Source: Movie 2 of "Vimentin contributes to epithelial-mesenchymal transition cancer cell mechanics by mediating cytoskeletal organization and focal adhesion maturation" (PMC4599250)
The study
The authors deplete vimentin, an intermediate filament protein, from MDA-MB 231 human breast cancer cells, or overexpress it in MCF7 cells, and test what it does in cell movement, mechanics and cytoskeletal organization.

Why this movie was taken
It is part of a single-cell tracking comparison between a control line (shLuc) and two stable vimentin knockdown clones (shVim #3 and #4). This file most likely shows shVim #3. Cells were seeded at low density for 18 hours, switched to 1% serum medium and filmed with a 20X objective, one image every 5 min for 3 hours (37 frames). It is a single greyscale transmitted-light panel without fluorescent markers. Coloured dots mark the tracked cells, and coloured lines are the paths they have travelled so far; the colours only tell cells apart. No clock or scale bar is visible.

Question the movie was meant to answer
How do individual cells of this line move, and what do their edges and shape do, over 3 hours?

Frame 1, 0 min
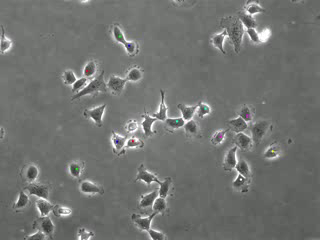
These are MDA-MB-231 breast cancer cells, probably a stable vimentin-knockdown clone, crawling individually on a flat substrate. In such mesenchymal-like cells, actin polymerisation pushes out a thin lamellipodium, integrin adhesions grip the substrate, and myosin II contraction pulls the body and rear forward. From other work, vimentin filaments form a cage around the nucleus, reach toward the periphery, bear mechanical load and help stabilise a front-rear axis. The experiment asks how well the cells hold an elongated shape, run their edges and keep direction when this network is depleted; the depletion itself cannot be seen here.

After 18 hours the cells are attached, but spread to very different degrees. Some are triangular or spindle-shaped, with concave sides strung between pointed corners, as expected when contractile tension pulls against a few adhesions. Others have a compact, thick body ringed by a thin, irregular skirt, probably lamella with small ruffles, and no obvious tail. A teardrop-shaped cell looks polarised, though one frame cannot tell its front from its rear. Many cells touch in loose groups, so neighbours may steer or restrain them. One very refractile, oblong mass, in the same group as the large, flat spread cell, could be a cell finishing mitosis, dying or poorly attached. Tracked cells have no paths yet, so speed and persistence remain unknown.

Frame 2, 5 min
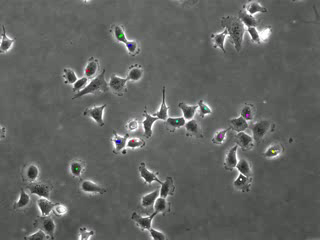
Over these five minutes the cells remodel their edges much faster than they move their bodies. Tracked cells barely advance, but their margins change shape, as expected when actin-driven protrusion and local retraction cycle over minutes while adhesions still hold the body.

The clearest change is in the refractile cell of the lower-left cluster: its elongated body shortens and rounds up beside its neighbour. That suggests lost adhesion or cortical myosin contraction; mitotic entry is possible, but no chromosomes can be seen. Between the two touching tracked cells near the centre, a broad process draws in to a compact dark knob, probably a retracting protrusion. The tracked cell at the end of the central chain changes from a ruffled, rounded outline to an angular one, so its tension is now focused on fewer corners.

The spindle cell's long process becomes thinner and slightly longer, and the teardrop cell's tapered end narrows, perhaps as a trailing tail. Persistence cannot be judged yet.

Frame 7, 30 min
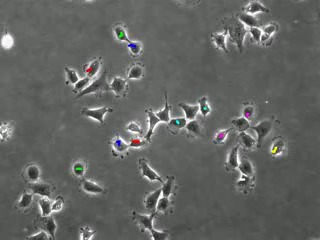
The cells keep reshaping in place: tracked paths remain well under a body length after 30 min, so protrusion and retraction mostly cancel out rather than becoming sustained travel.

The rounded cell in the lower-left cluster flattens again by about 15 min and regains an angular, ruffled margin, so its rounding was a brief loss of spreading and mitosis now looks unlikely. The refractile mass in the group with the large spread cell does something different: a darker, flattening body emerges at one end by 10–15 min, a second follows by 20–25 min, and by 30 min two adjoining cells lie side by side. That is what daughters respreading after a recent division would look like, although the division itself came before filming. The spindle cell at the left edge goes the opposite way, staying elongated until 25 min and then becoming a bright ball within five minutes. Such abrupt collapse implies adhesion release with cortical contraction; mitosis or death could follow.

The isolated triangular cell steadily stretches along one axis, while the central spindle cell's long process shortens, reversing its earlier extension. Vimentin loss may weaken such processes, but without the control that is a guess.

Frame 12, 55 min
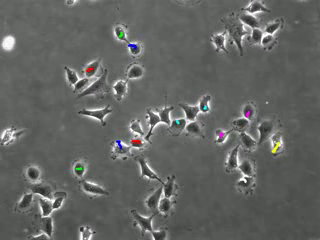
The cells keep reallocating adhesion and tension rather than travelling, since most tracked paths barely lengthen and even the longest stays within about a body length.

In the upper-right cluster, the two presumed daughters move apart and rebuild an interphase shape: one lengthens along one axis, while the other keeps a curved, probably protrusive edge. The spindle cell that collapsed at the left edge stays a smooth ball until 50 min, then lengthens at 55 min without narrowing. Anaphase elongation would look like this, and without visible blebbing or fragmentation mitosis gains support, but no furrow is present. Below it, the mottled, poorly spread cell pushes out a pointed process from about 45 min.

The spiky cell beside the large triangular cell draws its margin in and narrows, and their broad contact dwindles to faint strands by about 45 min, as released tension would allow. The tracked cell at the far right fans out broadly by 40–45 min, then contracts to a narrow body. The central spindle cell's long process dwindles to a thread, probably a retraction fibre, as a new corner forms.

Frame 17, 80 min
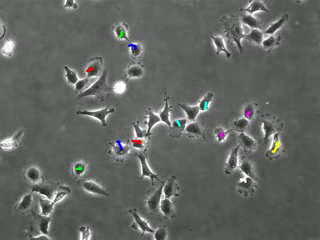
The cells gain and lose adhesion in opposite directions at the same time, while tracked bodies still barely advance. The spiky cell beside the large triangular cell narrows by 65 min, contracts at 70 min and is a refractile ball by 75 min. A thin strand links it to its neighbour, probably a retraction fibre. Mitotic rounding fits, but so does simple detachment, since cells rounding as they detach also leave retraction fibres (PMC10165398).

The earlier ball near the left edge stays elongated and becomes ragged at its lower margin from 60 min. Elongation followed by edge activity at a pole suits mitotic exit, but no clear furrow shows and early respreading or blebbing cannot be separated, so mitosis is not confirmed.

The tracked cell touching the large triangular cell re-opens a broad, curved lamella from about 65 min, yet its path hardly grows: protrusion is not yet coupled to body movement. The central spindle cell rebuilds its long process from about 60–65 min, along the line of the thread it had left, so this cell can still recover an axis. One presumed daughter in the upper-right cluster also stretches into a spindle. Near the bottom, a triangular cell loses a corner contact by 65 min and becomes spindle-shaped, probably as tension realigns.

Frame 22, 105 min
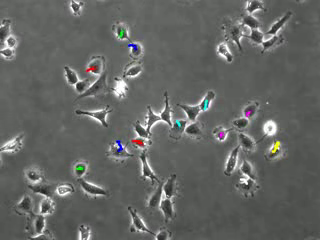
Rounding and respreading continue side by side, and body displacement stays small. Next to the far-right tracked cell, a broadly spread neighbour keeps a thin, broken rim until 90–95 min while its body narrows inside it, then contracts at 100 min and is a refractile ball by 105 min. A thin strand still ties it to an adjacent cell, probably a retraction fibre. Contraction of the body thus overlaps with release of the edge, and the frames cannot say which leads; mitotic entry fits, but so does detachment.

The ball at the left edge becomes two-lobed by 85–90 min and by 95–100 min is two small, round, adjacent cells, so division is now its likeliest fate, although a neighbour crowds the view. The ball beside the large triangular cell stays smooth until 90 min, elongates at 95 min, as in anaphase, then sprouts projections all round by 105 min: blebs or early respreading, not yet separable.

The far-right tracked cell reverses. It withdraws the end it had extended toward its neighbour, and by 105 min its body lies back near the start of its path, so its first excursion gave almost no net travel. The tracked cell with the broad lamella keeps it but advances only slightly. In the lower-left cluster, an elongated cell draws into a compact oval as its connection to the cell below disappears.

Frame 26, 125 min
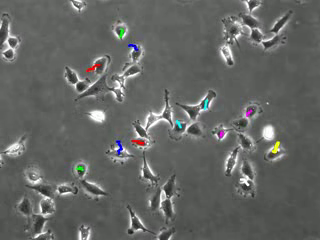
Adhesion collapse and respreading again run in parallel, with opposite outcomes. The isolated three-cornered cell below the large triangular cell holds its long arms until 115 min, then retracts its corners and thickens by 120 min. By 125 min it is a refractile teardrop trailing one thin thread, probably a retraction fibre. This speed implies adhesion release under myosin tension; mitotic entry or detachment could follow.

The ball that sprouted projections does the reverse. It stays bright until 115 min, then flattens within five minutes into two adjoining, ragged-edged bodies. Division is now likely and the projections probably belonged to exit and respreading; they hide any furrow. The presumed daughters at the left edge also flatten and become angular. The far-right ball tightens to a smooth sphere by 115–120 min and is slightly oval by 125 min, perhaps starting to elongate.

The strand joining the two uppermost tracked cells disappears by 120 min. The tracked cell with the broad lamella now shifts its body toward it by about a third of a body length, nearly as far as in the whole time before. This is modest evidence that protrusion and translocation are coupling; other paths barely grow.

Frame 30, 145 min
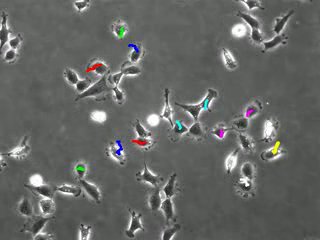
Rounding now dominates, probably as several cells enter mitosis, while one rounded cell divides. The far-right ball elongates from 130 min and pinches into a two-lobed figure by 130–135 min, which is best read as cytokinesis; its edge then turns ragged at 140–145 min as respreading begins.

In the upper-right cluster, the large spread cell has already drawn its margin into spikes, probably retraction fibres. It contracts by 135 min and is a ball by 140 min, so adhesions appear to yield before the cortex finishes rounding; its ball is clearly larger than the others. The spread neighbour of the central spindle cell collapses faster, within 5–10 min, and their contact thins away by 145 min; the compact cell with the bright ring in the lower-left cluster rounds by 140 min. Smooth outlines and the division beside them favour mitosis, but detachment remains possible.

The former teardrop cell is round by 135 min and oval by 145 min, the same elongation that preceded the far-right cell's pinching, though no furrow shows yet.

The tracked cell with the broad lamella swings it to the opposite side by 140–145 min, weakening the earlier hint of sustained coupling. The bottom spindle cell retracts its long process into a compact, cornered shape. Other paths barely lengthen.

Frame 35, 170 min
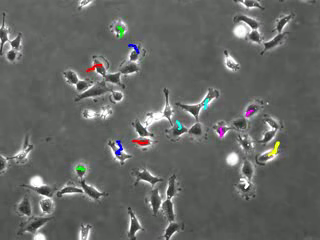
Probable mitotic exit now dominates: three refractile cells give up their tight cortical contraction and rebuild adhesions. The former teardrop cell gives the clearest division of the movie. It narrows at a waist by 150 min, only five minutes after elongating, and the waist thins steadily until by 165 min two bodies are joined by a thin bridge, as in cytokinesis. The far-right pair, already pinched, lose their brightness and open into two flattening, curved-edged cells by 160–170 min, about an hour after rounding. The ball beside the central spindle cell elongates at 155 min, then by 165–170 min shows a ragged, respreading part and a still bright part. Two daughters are likely, but the neighbour blurs the border.

Entry-like rounding also continues: the refractile spindle below the right-hand chain becomes a smooth ball by 160 min, and a cell at the lower border, beneath the lower-left cluster, rounds by about 155 min. The large upper-right ball and the lower-left one stay round.

The compact cell near the bottom re-extends a long process, and the ragged tracked cell left of centre narrows and grows pointed ends, so elongation remains recoverable. The tracked cell with the broad lamella fans it out again, but its path barely grows; protrusion is still poorly coupled to travel.

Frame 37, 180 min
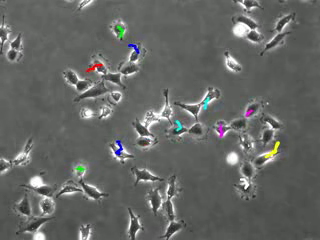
Post-mitotic respreading continues, but at different rates in sister cells. Of the two presumed daughters of the former teardrop cell, one flattens into an angular, ruffled body by 180 min while the other keeps a bright, thick centre inside a thin new rim. The refractile material beside the central spindle cell also relaxes, one part flat and ragged and the other still thicker, so it now looks more like two cells than one. Four balls, in the upper-right and lower-left clusters, below the right-hand chain and at the lower border, stay round without elongating.

The tracked cell with the broad lamella loses its smooth edge to a ragged remnant by 180 min, with hardly any advance. In contrast, the far-right tracked cell shifts toward its curved lamella as that edge disappears and the body becomes a spindle: a small step in which protrusion and translocation probably do couple.

Over three hours, cells reshaped extensively but mostly travelled within about a body length. They still formed long axes and presumably divided; linking weak persistence to vimentin loss needs the control.

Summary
These probable vimentin-knockdown MDA-MB-231 cells appear to move by the usual cycle of actin-driven protrusion, adhesion and myosin-driven retraction, but their edges change much faster than their bodies advance. From 0 to 30 min, cells ruffle, gain and lose corners and briefly round, while tracked bodies barely move. From about 65 min, a tracked cell re-opens a broad lamella, advances mainly at 105–125 min, swings the lamella to another side by 140–145 min and keeps only a ragged remnant at 180 min. It is still one of the two cells that get farthest, about three quarters of a body length.

Alongside this, nine untracked cells become refractile balls and many probably divide. Balls elongate, then give two adjoining, flattening bodies: at the left edge (30 to 95–100 min), beside the large triangular cell (75–120 min), at the far right (105 to 130–135 min), from the isolated three-cornered cell (135–150 min) and, less clearly, beside the central spindle cell (135–165 min). The far-right cell pinches into two lobes, and the three-cornered cell's waist narrows to a thin bridge, so cytokinesis is well supported there. Another pair was respreading when filming began. Some presumed daughters regain angular or spindle shapes; four balls remain at 180 min.

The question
The movie answers this partly. Tracked cells travel short, often bent paths, within about a body length over 3 hours. The far-right tracked cell goes one way for about the first hour, is back near its start by 105–110 min, then ends on the other side, so even the longest path lacks a fixed direction. Edges protrude, ruffle and retract over 5–15 min. Shapes switch between compact, angular and spindle forms; elongation is often unstable but recoverable, as when the central spindle cell's process dwindles to a thread by 55 min and regrows.

In the shLuc recording (Movie 1), tracked cells reach a median of about 18 image pixels from their start, against 11 here and 6 in clone #4 (9–11 cells each), assuming equal scale. Several shLuc paths are long and fairly straight. Weak travel is therefore shared by both knockdown clones, consistent with vimentin supporting persistence, but one field per line cannot exclude differences in density, contact or clone.

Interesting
1. None of the tracked cells becomes a ball, while nine untracked cells do. Tracking probably excludes dividing cells, so the paths may describe interphase migration only. I am confident of the pattern but not of the reason. Clone #4 also has several balls, whereas no fully visible shLuc cell was seen to round; this may reflect density or cell-cycle timing. Tracking every cell, with a histone reporter marking mitosis, would test it.

2. Five probable divisions keep time: about 10–25 min pass from a round ball to elongation, but separation and respreading vary much more. Loss of vimentin thus need not disturb the round phase. The large spread cell is different: its ball covers about 1.5 times the area of the others and has not elongated after 40 min. It may be polyploid, which is a guess. In other cells vimentin interweaves with mitotic cortical actin (PMC6744490). Timing divisions in shLuc, shVim and rescued cells, with DNA content and cortical stiffness, would test both ideas.

3. One presumed daughter of the three-cornered cell has flattened more than its sister by 180 min, although both look small and partly refractile. Unequal inherited adhesions or retraction fibres could explain this; such fibres are thought to carry a memory of interphase shape (PMC7614879). Confidence is low. Imaging paxillin and a membrane marker through division would show whether old adhesion sites predict which sister spreads first.

